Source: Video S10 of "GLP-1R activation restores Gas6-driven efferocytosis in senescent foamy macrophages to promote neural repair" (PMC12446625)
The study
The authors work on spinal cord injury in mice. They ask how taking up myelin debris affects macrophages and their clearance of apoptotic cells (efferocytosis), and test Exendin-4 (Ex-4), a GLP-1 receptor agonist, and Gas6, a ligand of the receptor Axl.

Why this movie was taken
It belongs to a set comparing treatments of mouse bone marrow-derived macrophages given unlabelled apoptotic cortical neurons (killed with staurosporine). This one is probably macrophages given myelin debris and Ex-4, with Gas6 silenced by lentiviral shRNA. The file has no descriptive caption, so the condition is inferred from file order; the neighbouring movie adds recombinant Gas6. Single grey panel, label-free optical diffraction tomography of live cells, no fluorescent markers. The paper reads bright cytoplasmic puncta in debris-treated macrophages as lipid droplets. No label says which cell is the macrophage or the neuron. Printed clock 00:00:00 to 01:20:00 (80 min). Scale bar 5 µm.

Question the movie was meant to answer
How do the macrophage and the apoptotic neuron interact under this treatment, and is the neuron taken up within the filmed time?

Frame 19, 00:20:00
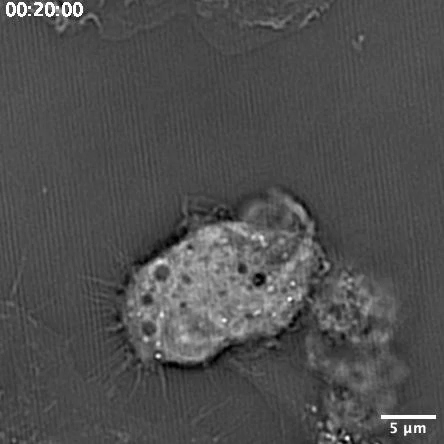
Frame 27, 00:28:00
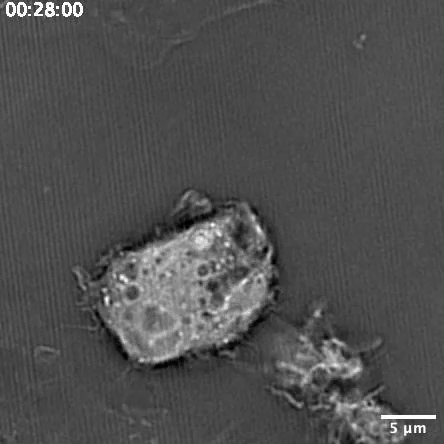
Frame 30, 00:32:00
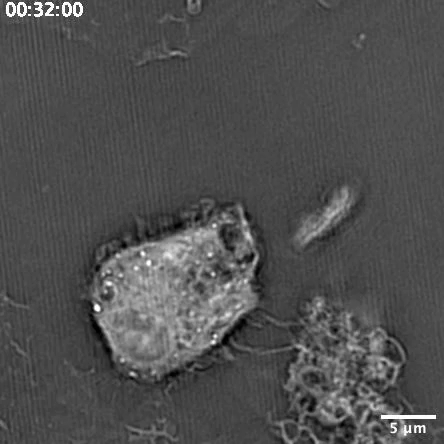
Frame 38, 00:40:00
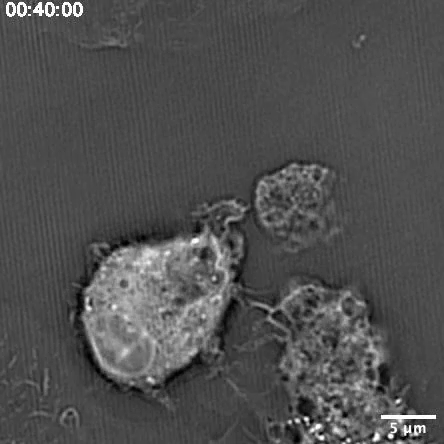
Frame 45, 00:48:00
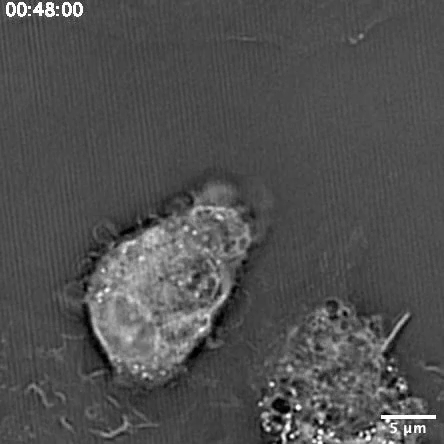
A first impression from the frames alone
The first neuron may have been released or only nibbled, and the second body may be its remnant. Seen: the first neuron's cap is lost into the shared outline by 28 min, the low-density zone behind the front shrinks to a 2-3 µm pocket by 32 min, and in that same interval a body of similar texture but smaller size appears a few micrometres beyond that front. Inference: partial removal followed by release would explain both the unexpectedly fast loss of cargo volume and the arrival of a new body of similar texture. The later re-grasp would then be a second attempt on one target. Arrival from another focal plane, or from the frothy material beside the flank at 20-24 min, explains it equally well, and no release is seen. If true, counting targets that vanish would overestimate efferocytosis.

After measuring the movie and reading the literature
The second body is probably a separate target
In the one event filmed, a smaller body appeared beside a macrophage that had just swallowed a dying neuron, but material stayed inside the macrophage, so the smaller body is more likely a second object than the first one spat out, although the paper's own figure outlines both as if they were one.

The tests that would settle this, a 3D volume at 28-32 min, dry mass and a label on the first neuron, cannot be run on this file. What follows is one event in one displayed section.

A macrophage meets a dying neuron, spreads over it, and by 28 min the neuron's cap is lost into the shared outline. Four minutes later a rod lies beyond the front, then a rounded net-like body about half the neuron's area, which the macrophage contacts at 40-44 min and includes at 48 min. Was this the first neuron, released or half-eaten? With only 21 images, 4 min apart, the act could be missed, but its consequences can be looked for.

If the neuron had been given back, the low-density space inside the macrophage should shrink. It is 2-5 µm² before contact, 17-20 at five of five time points from 28 to 44 min, 28-36 once the second body enters, and 4-8 from 60 min. The reported small pocket is only its front part. Brightness gained at uptake is kept, and two compartments show together at 48 min.

Some measurements speak against this. The zone is much smaller than the neuron, had already fallen from 40 to 17 µm² by 28 min, and later drops from 36 to 11 in one step with nothing seen leaving. Brightness falls by 610 units in that same step, more than the second body's 340. The outline loses 38 µm² at 24-28 min. Return of a whole neuron is thus unlikely; loss of a piece is not excluded.

Texture separates the second body (0.45-0.48 fine detail) from the neuron's main body (0.35-0.36), but not clearly from its side lobe (0.43-0.44) or the frothy neighbour (0.45-0.47). In mmc14, one of five other movies, an elongated then a round body appears with no engulfment seen before. A separate object is the best reading (inference, about 0.7); a shed piece about 0.18.

Fig. 4H shows this movie as Ex-4 with control virus and draws one dashed outline around the first neuron at 0 and 20 min, the second body at 40 min and a ruffle-like nub at 60 min. The text says engulfment succeeded within 40 min. Between those panels the cap has gone and the site is empty, so this row probably joins two targets. Whether counting was affected is untested. Release by "popping" and attempted nibbling are already described with soft particles (PMC8585483).

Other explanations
1. Release of the whole neuron, then re-grasp: about 0.04. For: timing and closeness. Against: the zone does not fall from 28 to 44 min and the brightness gained at uptake is kept.

2. A piece of the neuron left outside or shed and taken again: about 0.18. For: side-lobe texture 0.43-0.44 against 0.45-0.48; outline loss of 38 µm² at 24-28 min; a piece of about 340 units is below the scatter. Against: empty site at 28 min (though it could have been out of section); by eye the body is larger than the lobe.

3. A lobe of the advancing frothy cell: about 0.25, counted inside the 0.7. For: equal texture, and that cell advances in the same minutes. Against: no bridge in the section; the body is drawn to the macrophage.

4. The first neuron was never enclosed and lay above or below: about 0.08. For: one section only. Against: a remodelled internal zone until about 60 min.

5. Splicing or repeated frames: excluded as the cause. Repeats only pad 4-min images and the clock is continuous.

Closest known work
Nearest opened: PMC8585483 (passages), macrophages with soft antibody-coated gel particles: attempted partial eating (~14% of events) and "popping" (~24%), with sudden release or sudden completion. Same: nibbling and giving up a target as outcomes. Different: targets there were single labelled particles seen to deform and recoil; here neither was seen. Nothing about release is left as new; what is left is that one figure row probably joins two targets.

PMC7262594 (passages) and PMC7612538 (passages): fly macrophages clearing dying cells; no release found in the passages.

PMC4553390 (passages): zebrafish microglia taking dying neurons and fragments; no release of a soma found in the passages.

PMC9674339 (abstract only, not opened): microglia engulf one apoptotic neuron at a time.

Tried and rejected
A strict mask gave a fall of the low-density area at 32 min (14.5 to 7.5 µm²) because it cut the pocket out, as its overlay shows. A looser mask, run on all 21 times at three thresholds, replaced it. The choice was made after seeing the first result. First lobe regions for texture were misplaced and redone with 60 jittered placements each. Automatic outlines at 36-44 min merged macrophage, second body and frothy cell and are not used. Searches for released or half-eaten apoptotic cells found nothing closer than PMC8585483.

